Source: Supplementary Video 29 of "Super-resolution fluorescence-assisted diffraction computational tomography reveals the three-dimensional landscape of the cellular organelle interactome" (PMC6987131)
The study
The authors build a live-cell microscope that combines label-free three-dimensional optical diffraction tomography (ODT) with super-resolution fluorescence imaging, and use it to follow structures inside cultured cells over time.

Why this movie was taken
It belongs to a set of four movies (Videos 28-31) of different types of human mesenchymal stem cells (hMSCs) used to study ageing. Which hMSC type or genotype this one shows is not stated in the material available. Only ODT is used, with no fluorescent label. Grey level reports refractive index difference (Δn, bar from -0.013, black, to 0.027, white), so brighter means higher refractive index, related to denser material, and darker means lower. There is a single panel, probably one optical plane. The printed clock runs from 00:00 to 08:10 (read as min:s), with 50 frames about 10 s apart. Scale bar 5 µm.

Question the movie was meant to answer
What structures of high and low refractive index are visible in this type of hMSC, how many are there and where, and how do they behave over several minutes?

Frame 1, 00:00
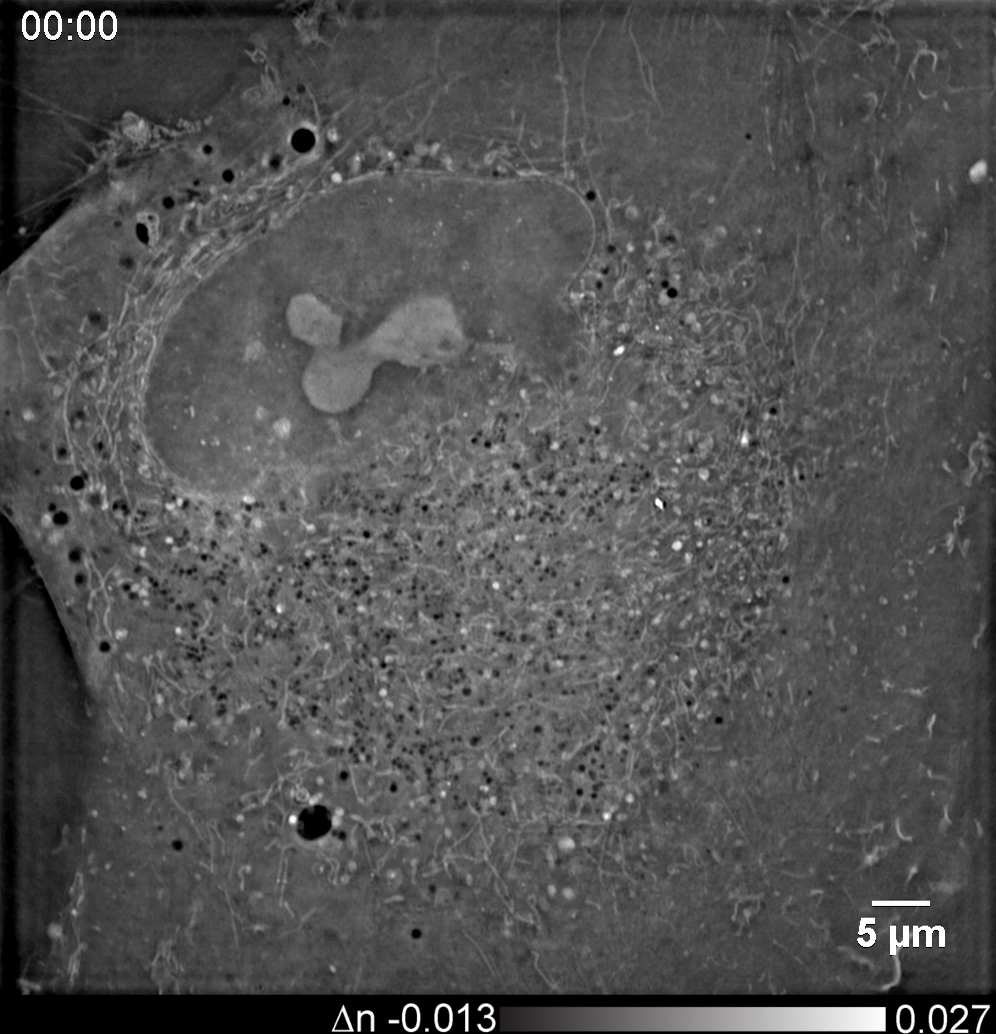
This is a mesenchymal stem cell, a stromal progenitor that can form bone, cartilage and fat, spread very thin on its substrate; its cytoplasm runs beyond most of the roughly 85 µm field. Contrast comes from how densely each compartment packs protein and lipid. The oval nucleus, almost 40 µm long, holds a dense, lobed nucleolus, probably several fused bodies, where ribosomes are made. Thread-like mitochondria bundle along the nuclear envelope on the side nearest the free cell edge and form a tangled network on the other side. The brightest small granules are probably lipid droplets, with some dense lysosomes possible.

Most striking are hundreds of round, low-index bodies, less dense than cytosol and so probably watery, membrane-bound vacuoles of endosomal or lysosomal origin; without a label this is unproven. Most are under 1 µm and crowd beside the nucleus, where endolysosomes usually gather around the microtubule-organizing centre. A few reach 2–3 µm toward the periphery, some touching bright granules.

The cell is in interphase, attached and intact. Its large size and vacuole load would fit an aged or senescent state, but neither proves it. The coming minutes test whether these vacuoles move, fuse or persist, and whether mitochondria remodel around them.

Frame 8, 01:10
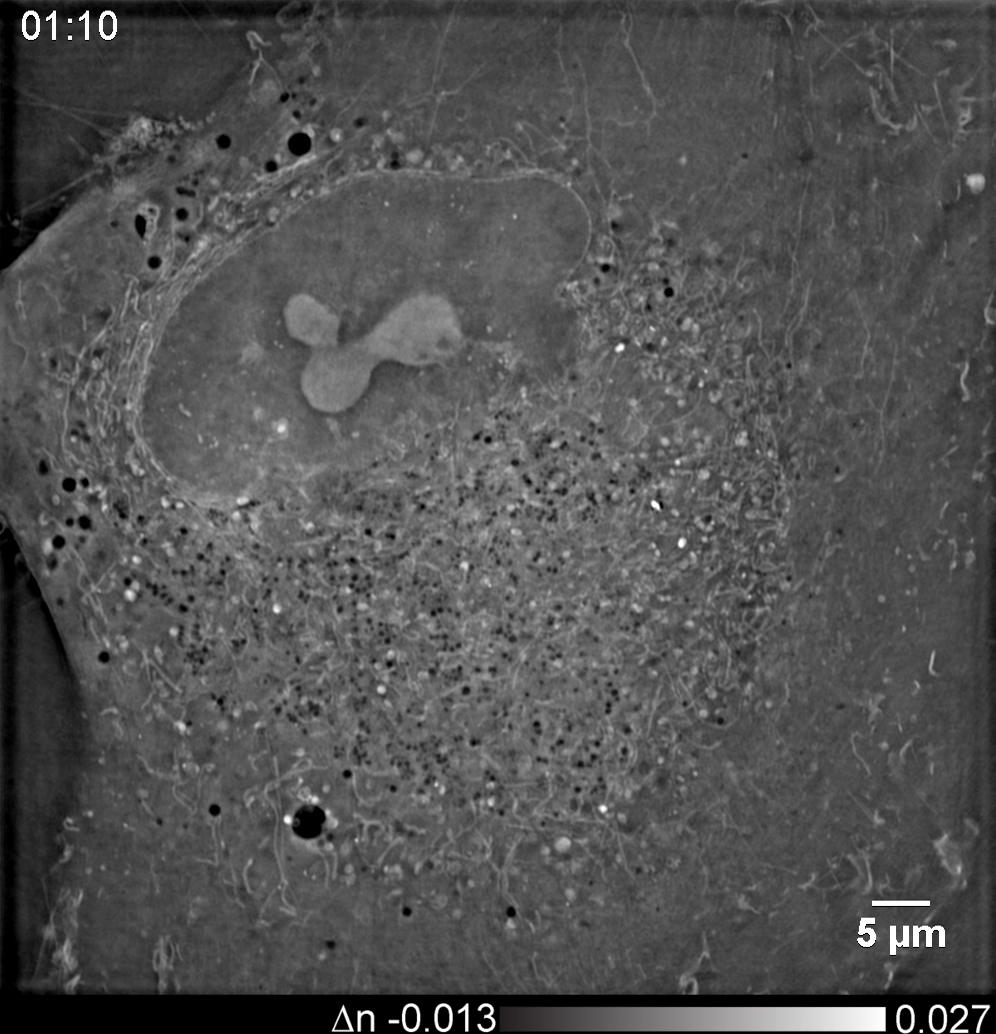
The cell is redistributing its low-index vacuoles and probably fuses two of them, while the nucleus and lobed nucleolus stay essentially fixed, so whole-cell drift cannot explain the motion. Between the nucleus and the free edge, vacuoles of about 0.8 and 1.1 µm approach from 00:00, touch by 00:40, and at 00:50 only one round body of about 1.3 µm remains. Its size is close to their combined volume and it stays single to 01:10, as fusion predicts; one slipping behind the other would not by itself enlarge the profile, but both had dimmed just before, so a focus change remains possible. Elsewhere vacuoles change neighbours within tens of seconds, probably carried intermittently by motors along microtubules, as endolysosomes are in other cells. A briefly elongated low-index profile beside them could be a stretched membrane or adjoining bodies.

The two largest vacuoles hardly move, and the lower one keeps a bright granule at its rim, hinting at stable contact or crowding. The dense field of small vacuoles beside the nucleus persists as a population. Mitochondrial threads bend along the nuclear envelope but stay elongated, with no sign of wholesale fragmentation.

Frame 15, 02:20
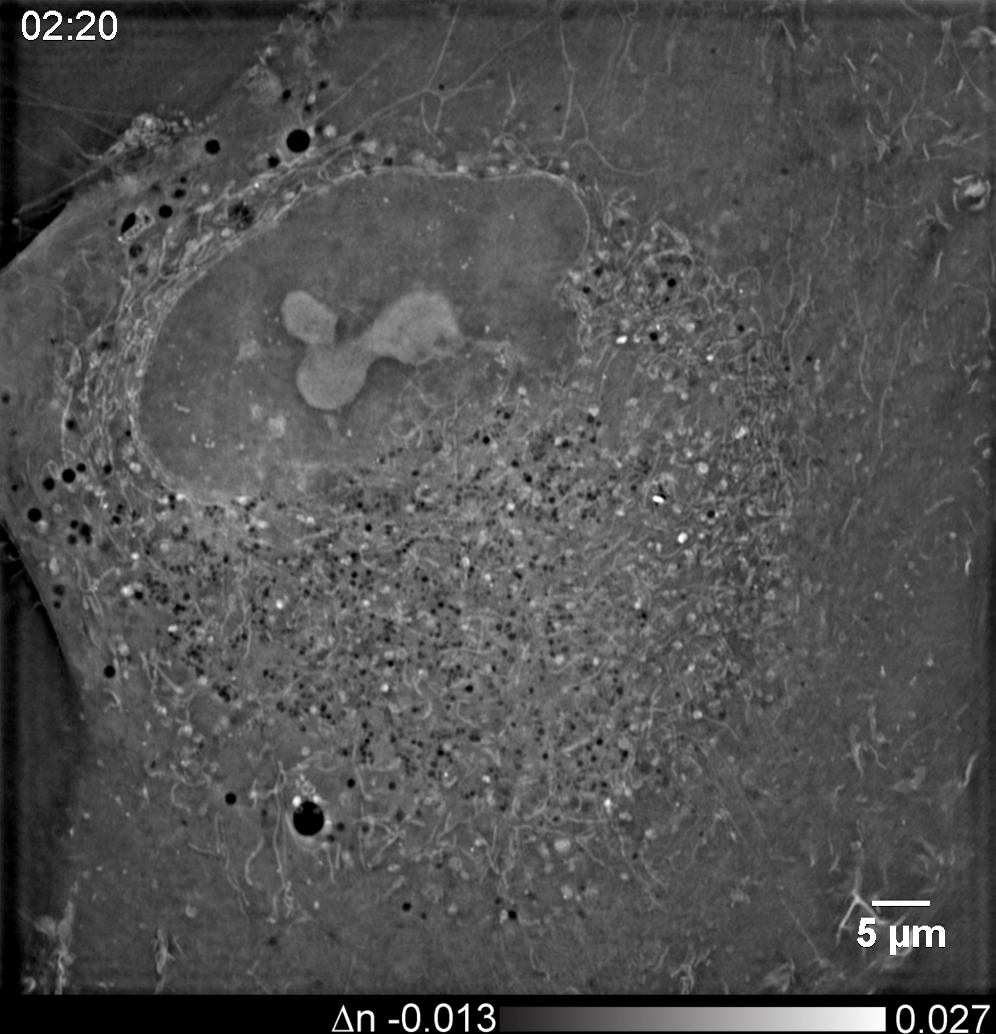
The cell moves its vacuoles individually rather than in a shared flow. Between the nucleus and the free edge, one vacuole creeps about 3 µm obliquely toward and along the edge in 70 s, while a neighbouring pair stays close together and barely advances. A net speed near 0.05 µm/s is roughly tenfold below typical uninterrupted motor runs in other cells, so intermittent or hindered transport is likely. The body that probably formed by fusion keeps one round outline. The two largest vacuoles stay put; the lower one keeps dense granules at its rim, though on a different side, so contact seems to persist while the partners shift.

The angular vacuole and the dense-walled body beside it tilt together between 01:50 and 02:00 without parting, suggesting that they are attached. The earlier elongated profile nearby now reads as separate round vacuoles, favouring adjoining bodies. A mottled low-index patch has emerged among the perinuclear mitochondria and persists; it could be clustered small vacuoles or a body entering focus. The concave free margin has crept outward by about 1 µm since the start, so the cell is slowly spreading there. Mitochondria keep bending but remain threadlike, and the small-vacuole population persists.

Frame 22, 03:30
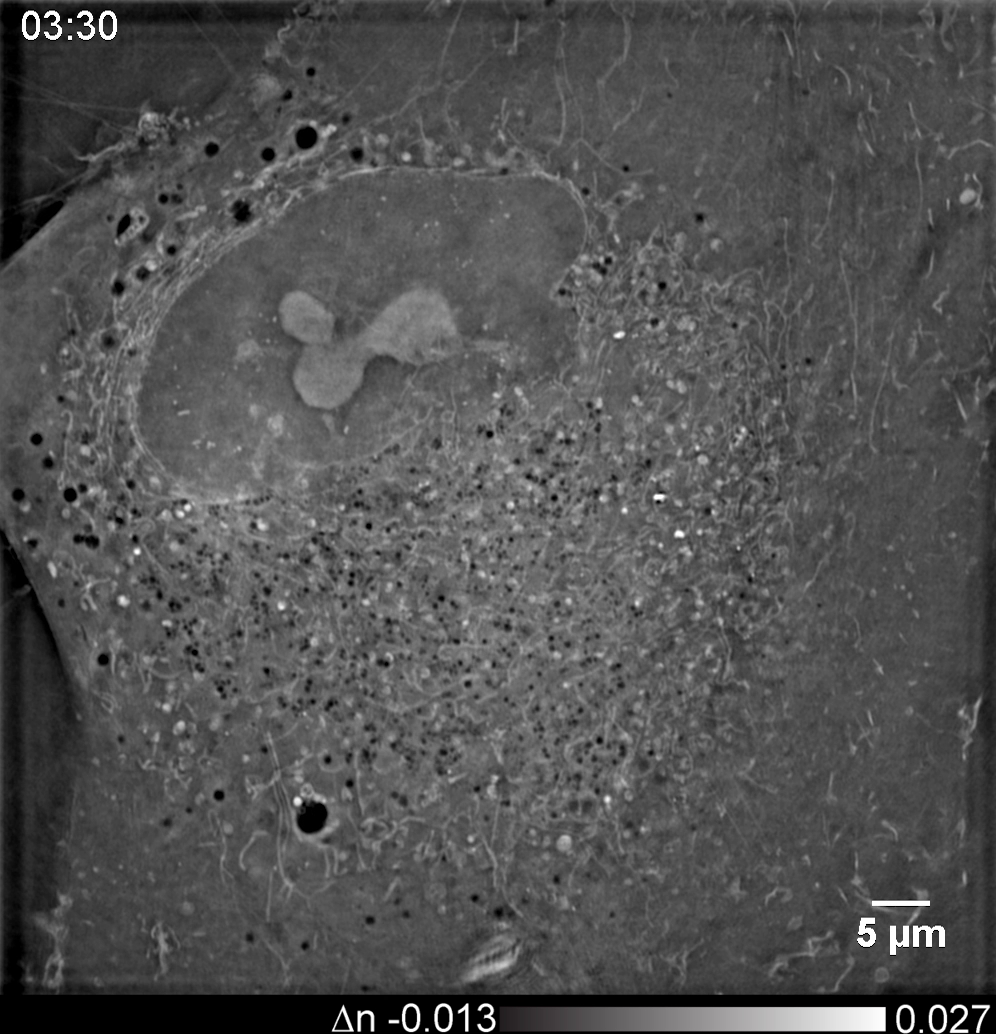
The cell is still sorting its vacuoles one at a time, now including transport parallel to the nuclear surface. A vacuole beside the angular one passes it and continues along the outer side of the mitochondrial bundle, where another vacuole lies close by. If I have followed it correctly, it covers roughly 5–8 µm in 70 s, about 0.1 µm/s, in uneven steps. That path, and its neighbours' independent movement, fit intermittent motor-driven transport, probably along microtubules running with the mitochondria, although no tracks are visible.

The angular vacuole does not follow, which supports local attachment or confinement. Near the free edge, vacuoles shift in different directions; several crowd into a tight cluster whose outlines overlap without clear fusion. The two largest vacuoles barely move, and the lower one keeps its dense granules.

The mottled perinuclear patch has become darker while staying about 1.9 µm wide. Small vacuoles packing together would be expected to narrow it, so a single body coming into focus now seems more likely. The nucleolus is unchanged, and mitochondria bend but remain threadlike.

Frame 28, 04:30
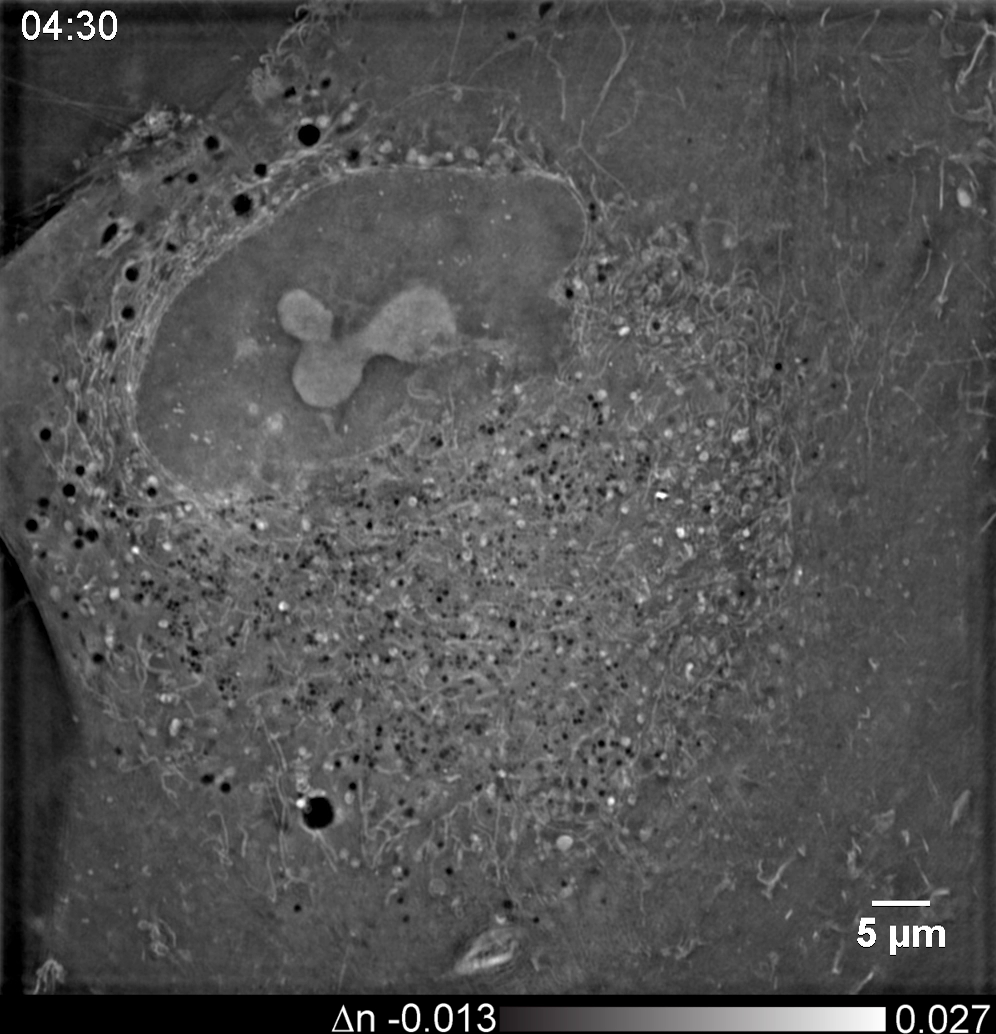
The cell moves its vacuoles in short steps separated by pauses, supporting intermittent transport. On the outer side of the mitochondrial bundle, one vacuole slides about 1.3 µm along the bundle within 10 s, then nearly halts for most of the interval, while the vacuole behind it barely advances. Toward the free edge, another covers roughly 3 µm, yet a neighbour of similar size stays put. Motors engaging and detaching, or crowding, could produce these pauses.

Two vacuoles that appeared to touch beside the angular one are probably the pair now separated, which argues that they had not fused. The angular vacuole looks slimmer and shifts about 1 µm outward near the end, so any anchoring is not rigid; tilting or focus could also narrow its profile.

The mottled perinuclear patch now reads as a single, nearly round vacuole about 2 µm wide. Fusion of smaller vacuoles is possible, but entry of one body into focus explains it equally well. The two largest vacuoles, the small-vacuole field and the nucleolus persist, and mitochondria remain threadlike.

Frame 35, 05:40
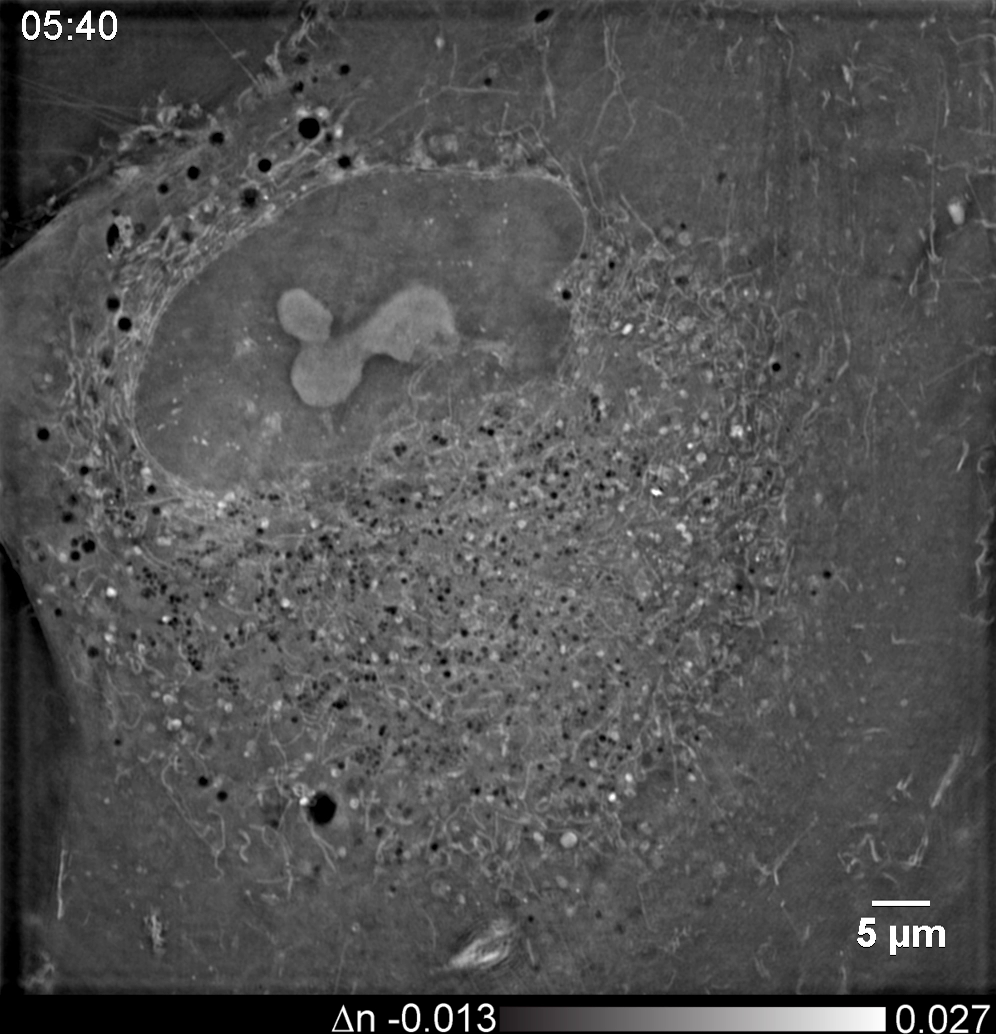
The cell keeps moving its vacuoles in short runs, and these close encounters do not end in fusion. On the outer side of the mitochondrial bundle, the trailing vacuole holds nearly still until 04:50, slides about 2.5 µm over the next 30 s, then stops beside the leading one. Both keep separate round outlines to 05:40, so contact alone evidently is not enough; endolysosomal fusion generally needs tethers and SNARE proteins. Near the free edge, a small vacuole repeatedly shows beside a larger one and disappears again behind it, so overlap can mimic merging.

The large round vacuole beside the nuclear envelope darkens no further. From about 05:20 it fades back to a mottled patch, which favours a body moving through the focal plane over lasting fusion of smaller ones, though a change in content is possible.

The angular vacuole turns upright around 05:30 without leaving its dense-walled partner, as expected if it pivots on a local attachment. A forked thread, probably a mitochondrion, keeps its tip against the lower large vacuole throughout, opposite the dense granules, suggesting a lasting contact. Other mitochondria splay and curl outward from the bundle but remain threadlike. Dense granules now cap the upper large vacuole as well. The small-vacuole field and the nucleolus persist.

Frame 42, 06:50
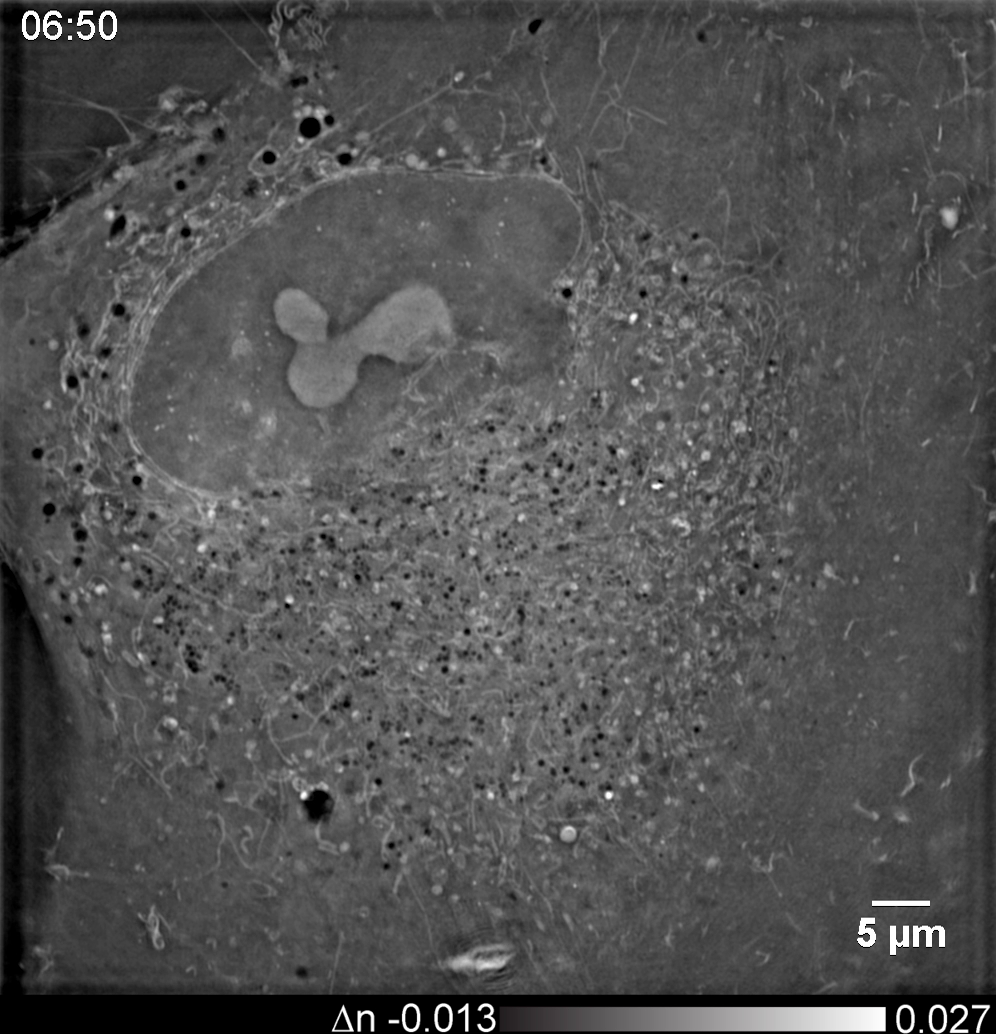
The cell now separates a vacuole pair that had looked ready to merge. On the outer side of the mitochondrial bundle, the two that had come together stay about 1.5–2 µm apart, centre to centre, until roughly 06:30. One then moves outward, reaching about 3.5 µm from its neighbour by 06:50 and dimming as it probably leaves focus, while the other holds nearly still. This supports reversible contact over fusion, and independent motor attachment or release.

Toward the free edge, the upper large vacuole now carries about four dense granules on its rim, and a small vacuole settles beside it by 06:50, again keeping its own outline. The angular vacuole now leans, with a dense granule at its upper end, so its attachment permits pivoting. The mottled perinuclear patch fades further, consistent with leaving the focal plane.

The lower large vacuole loses its round outline from about 06:10, flattening and then narrowing toward the thread-like mitochondrion that still touches it opposite its dense granules. A pull at that contact would explain the tapered end, though local indentation or tilting through focus is also possible. Mitochondria loop and splay but remain threadlike, and the nucleolus and small-vacuole field persist.

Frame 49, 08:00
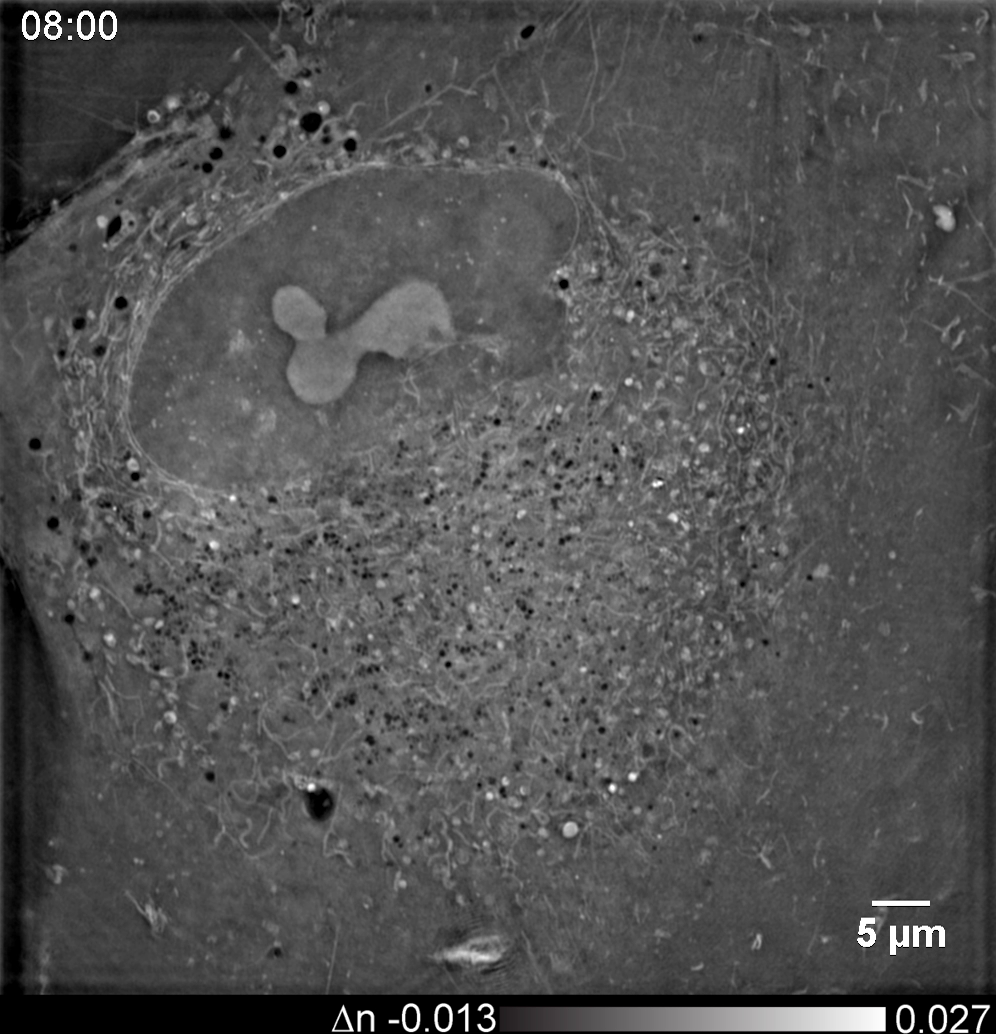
The cell brings another vacuole pair into apparent contact and again keeps them distinct. Between the angular vacuole and the upper large one, two vacuoles close up by about 07:40 and look nearly joined at 07:50, yet at 08:00 they are separate round bodies about 1.5 µm apart. Reversible docking or simple crowding would explain this better than fusion.

On the outer side of the mitochondrial bundle, the vacuole that had dimmed reads dark again from about 07:20, still well apart from its neighbour, which supports movement through focus over loss of contents. Another, near the angular vacuole, shrinks and fades from about 07:30, probably leaving focus too.

The lower large vacuole is drawn out into a teardrop toward its attached mitochondrial thread until about 07:20. The thread then lies along the vacuole's side, and by 07:50 the outline is a smoother oval that keeps its dense granules. The taper therefore eased as the contact changed, which fits tension at the contact, though tilt could contribute. The angular vacuole stays elongated in place. Mitochondria remain threadlike, and the nucleolus and small-vacuole field persist: over eight minutes the cell reshuffles individual vacuoles within a stable overall layout.

